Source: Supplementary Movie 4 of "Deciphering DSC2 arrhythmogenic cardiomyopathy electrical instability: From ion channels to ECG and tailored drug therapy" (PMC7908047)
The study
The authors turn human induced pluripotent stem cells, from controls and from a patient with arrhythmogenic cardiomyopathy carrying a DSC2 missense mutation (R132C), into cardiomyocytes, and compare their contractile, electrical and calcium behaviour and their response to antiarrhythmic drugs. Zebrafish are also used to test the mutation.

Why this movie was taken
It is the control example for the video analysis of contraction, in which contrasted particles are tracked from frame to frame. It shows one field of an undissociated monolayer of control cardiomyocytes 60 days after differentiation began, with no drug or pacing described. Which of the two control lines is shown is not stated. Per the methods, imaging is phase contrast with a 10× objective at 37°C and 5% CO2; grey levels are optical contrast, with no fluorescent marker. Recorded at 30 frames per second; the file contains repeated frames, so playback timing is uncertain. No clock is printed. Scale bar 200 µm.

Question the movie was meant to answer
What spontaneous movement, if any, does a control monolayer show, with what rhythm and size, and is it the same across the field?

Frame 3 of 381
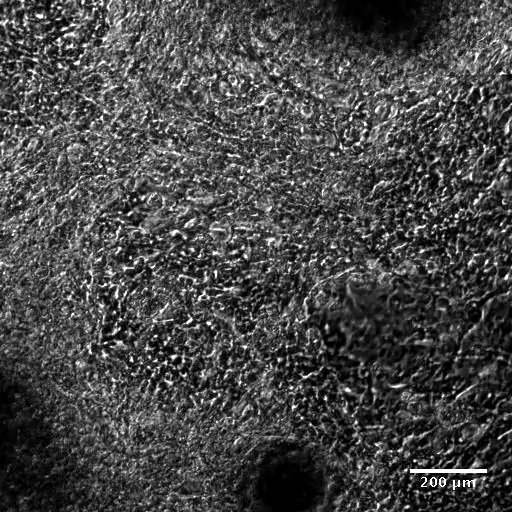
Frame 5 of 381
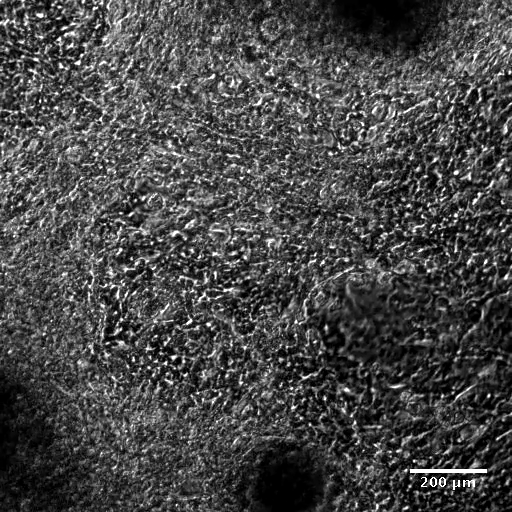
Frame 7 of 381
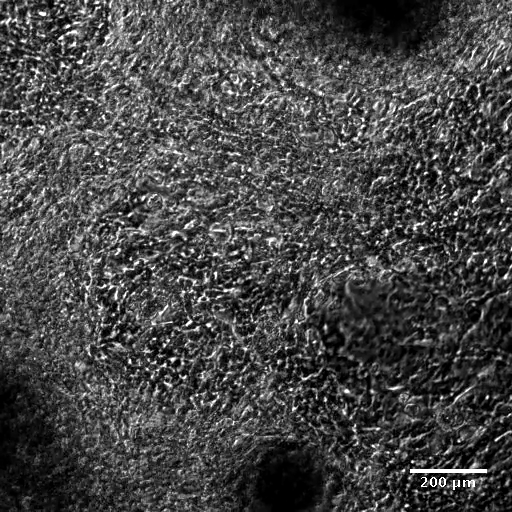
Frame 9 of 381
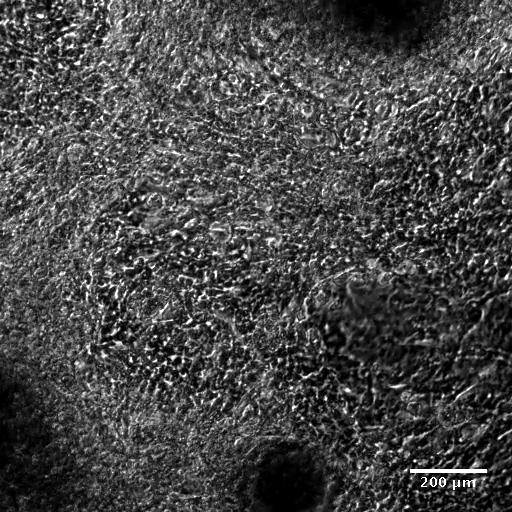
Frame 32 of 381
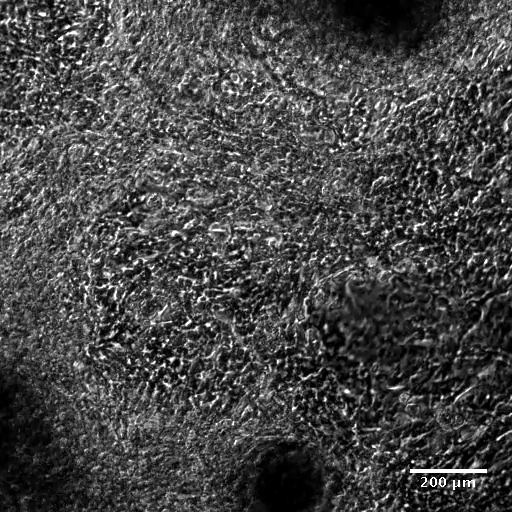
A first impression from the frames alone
Each beat follows a two-stage, looping path: a sideways jump toward the middle, then a swing toward the clump past rest. Cells here do not shorten and recoil along one line. They jump about 10 µm toward the middle of the field within about one frame, lose that shift, and are then held about 10 µm nearer the clump than at rest before returning. The outward and return paths differ, so at least two pulls with different timing act on the same cells. Passive recoil along one axis cannot carry cells past rest in a new direction. Possible causes are later or longer contraction of thick tissue in the clump, regions with different action potential or calcium duration, or identical activation combined with uneven stiffness and adhesion. A method that reports only displacement size would merge the two stages or read them as a double peak, which matters when control is compared with mutant.

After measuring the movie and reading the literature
Heart-cell sheet pulled two ways each beat
In one beating sheet of human heart cells grown from stem cells, the whole field starts to move almost together, but tissue around dark clumps stays shortened longer, so neighbouring cells swing towards the clumps and trace a loop instead of a straight line.

The first reader was right that this control sheet does not move out and back along one line. The file repeats every tenth frame; with repeats removed the beat recurs every 7.13 frames, so beats can be folded to see the path at finer phase than the camera gave. Beside and below the upper clump, tissue jumps about 9 µm left and 4 µm up, mostly in one frame, then swings to about 9 µm straight up towards the clump before returning. The two stages lie 63° apart and 45 of 45 beats turn the same way. A synthetic straight path with blur, dimming and noise makes no such loop.

Two details need correcting. The tissue does not go back to rest between stages: its distance from rest stays at 8-10 µm, so a size-only curve merges the stages there, while 22% of tiles elsewhere show a double peak. And loops are found in 132 of 196 tiles, not only at the upper clump.

Displacement begins almost together. Tissue far from the clumps then lets go, while tissue around them stays shortened 1.7 to 2 times as long, at 3 of 3 clumps, and the middle is stretched. Late motion points towards the nearest clump in 150 of 179 tiles; randomly placed edge discs match this in 1.7% of draws. The bottom clump is the weak case (36 of 59 tiles, 13 pointing away), and shortening near clumps also starts somewhat later.

What is seen is two movements with different time courses. Why they differ is untested. Longer active contraction, slower recoil, uneven grip or longer action potentials could each do it, and no voltage, calcium, thickness or soft-substrate test is possible here. The argument against passive recoil holds only for a uniformly driven linear elastic sheet.

The pattern did not repeat in the one other monolayer opened. In the patient movie 2 of 49 strongly moving tiles loop, and coarse sampling is not the reason, since the control decimated to a similar rate keeps its loops. That movie has no comparable opaque clumps, but one field says nothing about the mutation. Both files imply very fast rhythms at 30 frames per second, so times are given in frames.

The source paper reduces motion to displacement against time and asynchrony percentages; I found no direction or loop in its text, Figure 3, Table S2 or Figures S10 and S11. Stable, regionally complex motion with neighbours stretched is known on rigid dishes (PMC9299844), as is possible passive stretch of the sheet centre (PMC7511828). What remains new is the clump-directed loop in one field: a new case of a known kind, useful as a warning for scalar assays.

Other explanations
1) Near-uniform activation with uneven force, stiffness and adhesion on a rigid dish (PMC9299844). For: same culture type, stable beat to beat. Against: only the purely linear elastic, single-time-course form is excluded by two modes; nonlinear or viscous forms remain. About 35%; it is a possible cause of the same timing pattern, so it overlaps the best explanation.
2) Regional action potential or calcium duration. For: the end of shortening varies more than onset. Against: not measured; PMC9299844 saw similar action potentials where motion differed. About 15%.
3) Later activation of clumps. For: shortening starts 0.3-0.8 frame later near clumps. Against: the end is delayed by about 1.5-2 frames and displacement onset is near-synchronous. About 10% as main cause.
4) Tracking, focus, repeated-frame or stage artefact. Against: checks. Under 3%; out-of-plane bulging may still alter amplitudes beside clumps.
5) Wrong playback clock. It affects absolute times, not the existence of a loop; all times are therefore in frames.

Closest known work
Nearest: PMC9299844 (opened). Same: hiPSC-CM monolayers on rigid plastic or glass with complex motion constant beat to beat, regional variation of contraction duration, and a model in which stronger cells shorten while neighbours are stretched. Differs: scalar pixel-intensity motion in grid squares; no two-dimensional path or relation to clumps in the passages read.
PMC7511828 (opened). Same: motion vectors, relaxation starting in the centre of the sheet, possible passive stretch there. Differs: speed maps and direction histograms; no closed-path analysis or clumps in passages read.
PMC3984432 and PMC5805275 (abstracts only): single-cell image correlation; MUSCLEMOTION.
Left as new: the beat-locked looped path, and its late direction and longer shortening tied to dark clumps, in one field.

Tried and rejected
Repeated-frame artefact (removed; loops remain). Straight path plus blur or dimming. Stage shift (directions diverge; scale bar static). Return to rest between stages (rejected: plateau). Uniqueness to the upper clump (rejected). Chance alignment with clumps at the frame edge (1.7% of random draws). Coarse sampling as the reason the patient movie looks straight (rejected: decimated control keeps 133 of 196 loops). Generality: not supported; patient movie has 97% of variance in one mode. It has no comparable opaque clumps, but it is one field of another line, so this is not a genotype or clump-absence test.

